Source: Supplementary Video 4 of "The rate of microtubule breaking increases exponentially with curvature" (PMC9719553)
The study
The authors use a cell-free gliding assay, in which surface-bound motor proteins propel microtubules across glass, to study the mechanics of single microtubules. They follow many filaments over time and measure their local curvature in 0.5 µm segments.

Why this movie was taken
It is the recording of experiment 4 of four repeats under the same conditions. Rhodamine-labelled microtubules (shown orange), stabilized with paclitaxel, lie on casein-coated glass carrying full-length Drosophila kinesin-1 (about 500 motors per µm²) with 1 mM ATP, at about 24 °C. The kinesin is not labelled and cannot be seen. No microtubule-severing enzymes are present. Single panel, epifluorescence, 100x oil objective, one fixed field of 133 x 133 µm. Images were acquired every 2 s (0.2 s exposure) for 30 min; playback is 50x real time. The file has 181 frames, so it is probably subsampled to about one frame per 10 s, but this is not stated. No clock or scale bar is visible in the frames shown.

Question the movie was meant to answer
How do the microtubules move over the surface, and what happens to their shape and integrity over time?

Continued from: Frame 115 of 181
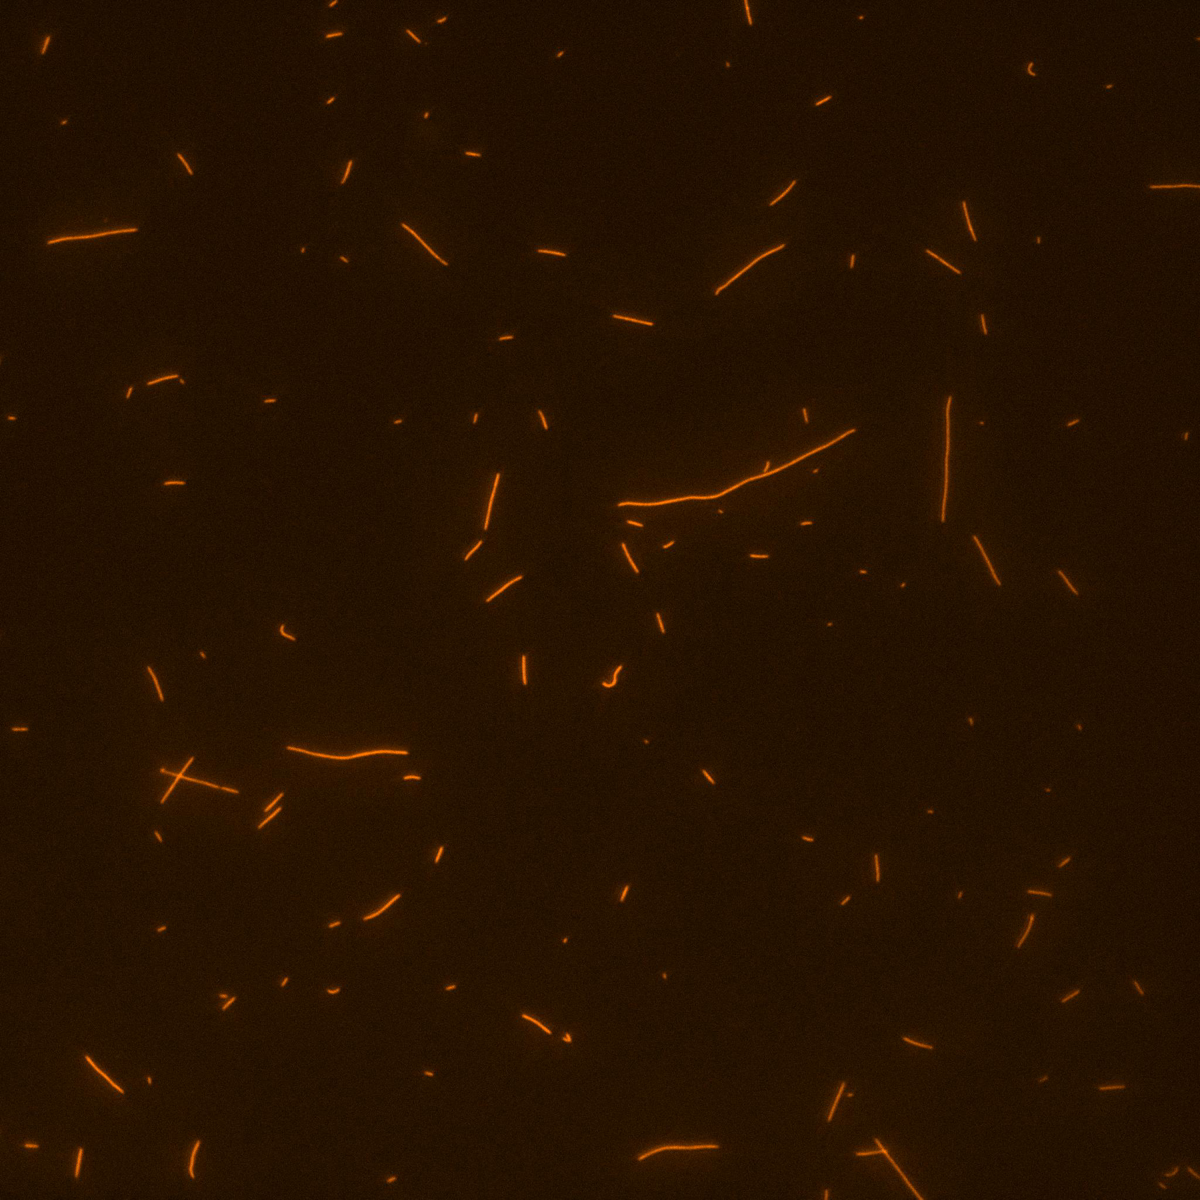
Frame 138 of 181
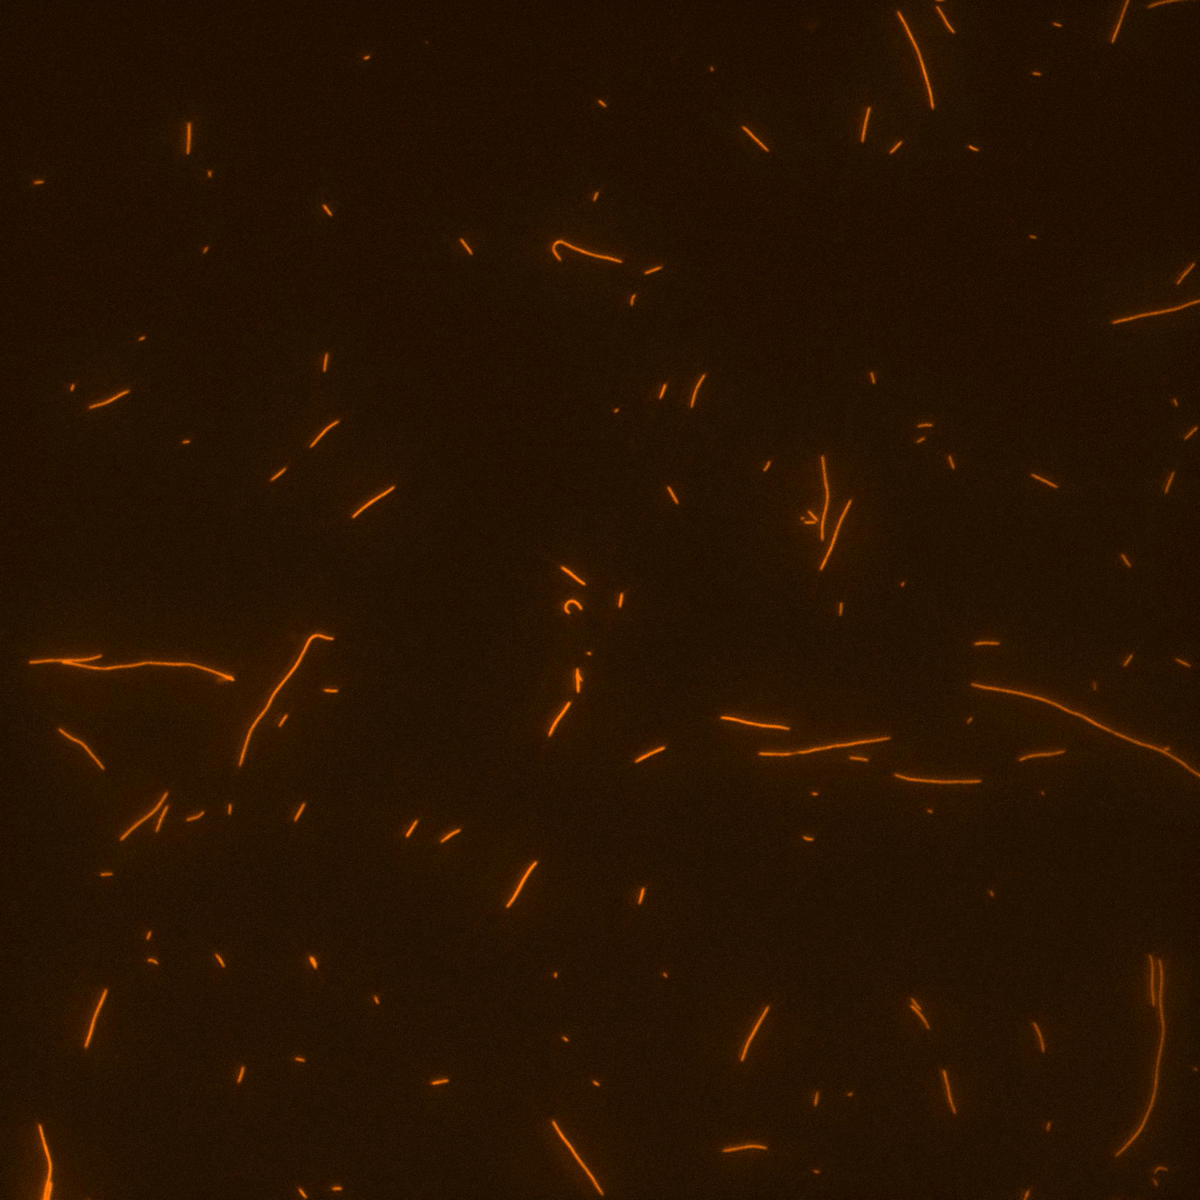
Kinesins carry the longest lattice out of the field apparently whole. The microtubule of about 29 µm followed a curved path down the left side, at about 0.8 µm/s for 80 s, passing over or under several others. A filament of similar length then reached the lower edge, consistent with its path.

Severe crumpling again proves survivable. A filament of roughly 20 µm glides leftward across the middle of the field until its front hooks and stalls. Over the next 40 s or so the rear keeps coming, the body crumples into waves and folds into a hairpin, and then the front runs free and pulls the lattice out. In the current frame it is mostly straight with a bent end, still close to 20 µm. It can be followed through every sample, so this is one lattice that lost no detectable length. Probably the front snagged and rear motors compressed it. The fork at the left edge is best read as two overlapping microtubules, because its longer arm, about 19 µm, matches one tracked from below the centre.

The current field holds more filaments over 15 µm than the last one did, so turnover can reverse the apparent loss of long filaments from one view to the next. Pieces under 2 µm nevertheless remain about twice as common as at the start. No severing can be identified in this interval.

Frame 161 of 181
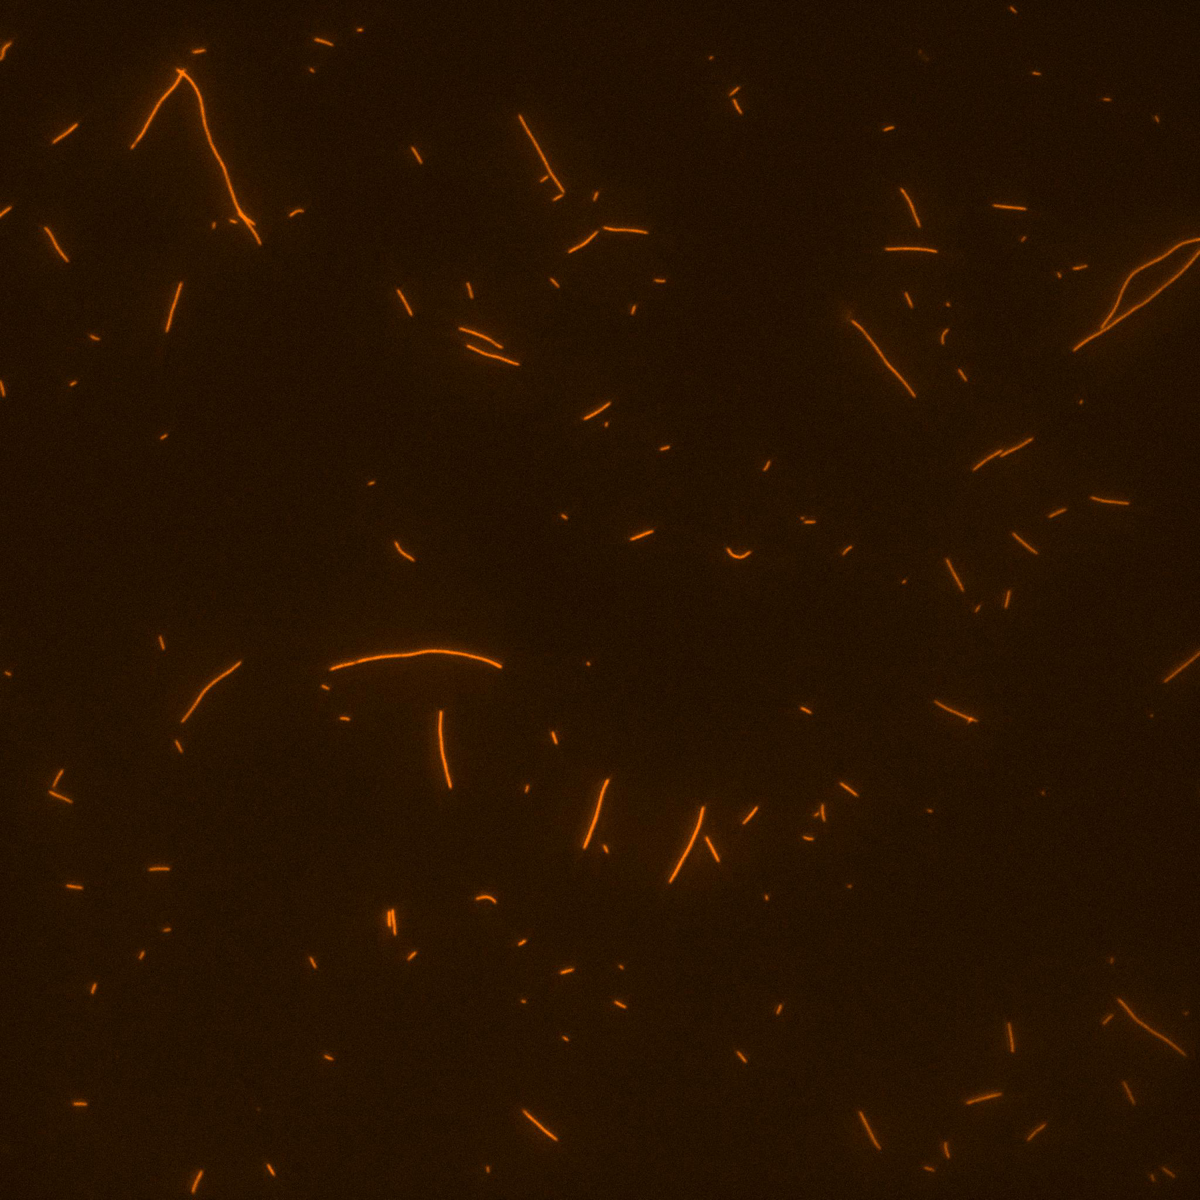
Kinesins carry an even longer lattice whole while a short one is torn. The filament that was still entering at the right edge proves to be about 43 µm long. It crossed to the left edge at about 0.8 µm/s, keeping its length while fully in view, and waves in its rear part flattened within 30 s. So even 26 minutes into the run, the longest filaments are not necessarily lost to motor forces. A microtubule of about 19 µm entered at the lower left, glided up and rightward, then turned to form the broad arc left of centre, fitting a leading tip that curves while the body follows.

Short filaments again bend hardest, with two outcomes. Beside the long one, a filament of about 9 µm wound into a coil about 3 µm wide, then unwound within about 20 s to a straight rod of the same length and signal. Near the upper right, a 3 µm filament was caught and hooked; 10 s later a stub of about 1.2 µm sat at the caught end and a piece of about 1.7 µm lay beside it. Their signals add up to the original, so it probably broke near the anchor.

A small C-shaped filament is now opening, probably after intermittent pinning. The inverted V at the upper left is two microtubules crossing: arms of about 10 and 21 µm were apart 10 s earlier.

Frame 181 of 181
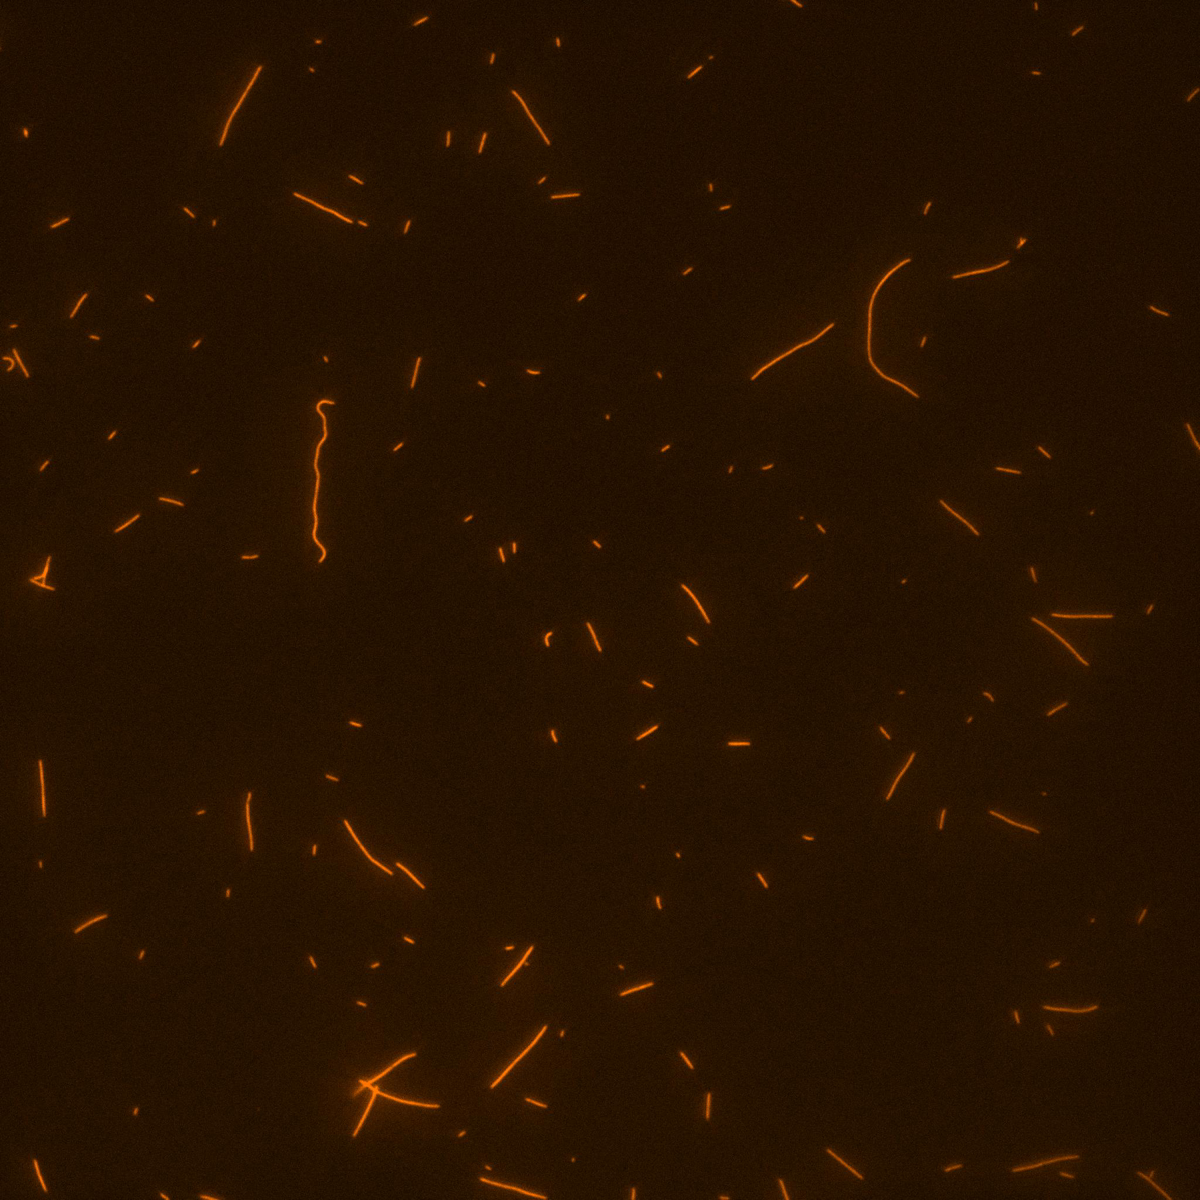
Kinesins fold a long lattice almost double and then pull it out again. A microtubule of about 20 µm kinks near the upper centre, becomes U-shaped, doubles back into a narrow loop, then extends with a hooked end. It is now wavy but mostly straight, still about 20 µm long. It advances less than freely gliding filaments, so its front probably snags repeatedly while motors behind keep pushing. Below it, a two-looped coil opens into a hook of similar length.

The longer of the two microtubules that had crossed as an inverted V, about 21 µm, crosses the field diagonally at about 0.8 µm/s for 170 s without shortening, while the shorter one, about 10 µm, leaves intact across the upper edge. The 19 µm arc also turns downward whole.

Overall, most tracked lattices survive bending and transport for minutes. The population has still shifted: about 147 separate pieces lie on the glass against about 90 at the start, those under 2 µm have risen from about 38 to 98, and the summed length has fallen rather than grown. More but shorter pieces from no more total polymer is what slow fragmentation would give, matching the few pinned filaments that seem to lose their held ends earlier; landing and departure of filaments could add to it.

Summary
Surface-bound kinesin-1 uses ATP to step toward microtubule plus ends, driving filaments minus-end first at about 0.75–0.85 µm/s (assuming 10 s per frame) throughout the 30 min. The leading tip sets the path and the motors carry the body after it; at 11 min (frame 68), bends stay fixed on the glass while lattice runs through them. Crossing filaments pass over or under one another, and a three-filament bundle at 10 min separates by 11 min, so its members were not firmly crosslinked. When a front snags, motors behind probably keep pushing and buckle the filament into hooks, hairpins or coils. Most that can be followed pull straight again at unchanged length, from a 6 µm filament coiled for about 110 s to ones of 20 and 25 µm. A few short filaments caught by one end instead seem to break there, leaving a stub on the glass. Filaments continually leave and enter the field, and long ones persist: about 29 µm at 19 min and 43 µm near 26 min. Over the run, separate pieces rise from about 97 to 142 per field (averages of the first and last 3 min), those under 2 µm from about 40 to 92, while summed length falls by about 15%.

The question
Movement is answered clearly: filaments glide steadily along tip-led paths, shown by frames 60–68 and 89–92. Shape is answered clearly in kind: most are straight or gently wavy, with transient sharp bends, mainly in short or snagged filaments (frames 26, 50, 72–75, 95–106, 131–138, 170–177). Integrity is answered in part. Long, freely gliding filaments keep their length, and the apparent breaks in frames 60–68 and the inverted V in frame 161 are separate microtubules touching. Four short, end-held filaments do appear to break (frames 7–8, 10–11, 49–50 and 143–144): in each a stub stays at the held end and the rest comes free, with signals roughly adding up. The rising number of pieces without more total polymer fits slow fragmentation, and the three repeat recordings show the same rise in piece number and the same growing share of short pieces. Turnover across the field edge, landing or loss of filaments and the 10 s sampling prevent a breakage rate from being read off here.

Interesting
1. Breakage seems to favour filaments caught by one end and sharply hooked, near the anchor, rather than freely gliding ones. The held end may combine the tightest curvature with motor tension. The breaks are moderately sure, since a piece landing at the same spot could mimic one; the cause is unsure. Add sparse inactive kinesin to create pins, image faster, and compare curvature just before breaking with that of pinned filaments that survive.

2. Equally tight coils can survive: 6, 7 and 9 µm filaments coiled to about 3 µm across and opened at full length and signal (frames 26, 95–106, 145–148). Curvature alone therefore does not decide the outcome; breaking may be a matter of chance, time or local lattice damage. Survival is sure, the reason speculative. Measure waiting time before breaking against curvature for many pinned filaments.

3. Bends stay fixed on the glass as filaments pass, so each lattice segment is repeatedly bent and straightened. This might wear the lattice; in other gliding assays kinesin-1 broke unstabilized GDP microtubules within minutes, and free tubulin protected them by repair (PMC7611741). The bend behaviour is fairly sure, wear here speculative. Compare breakage per distance travelled at several motor densities, with a no-ATP control and differently labelled free tubulin to mark repair.

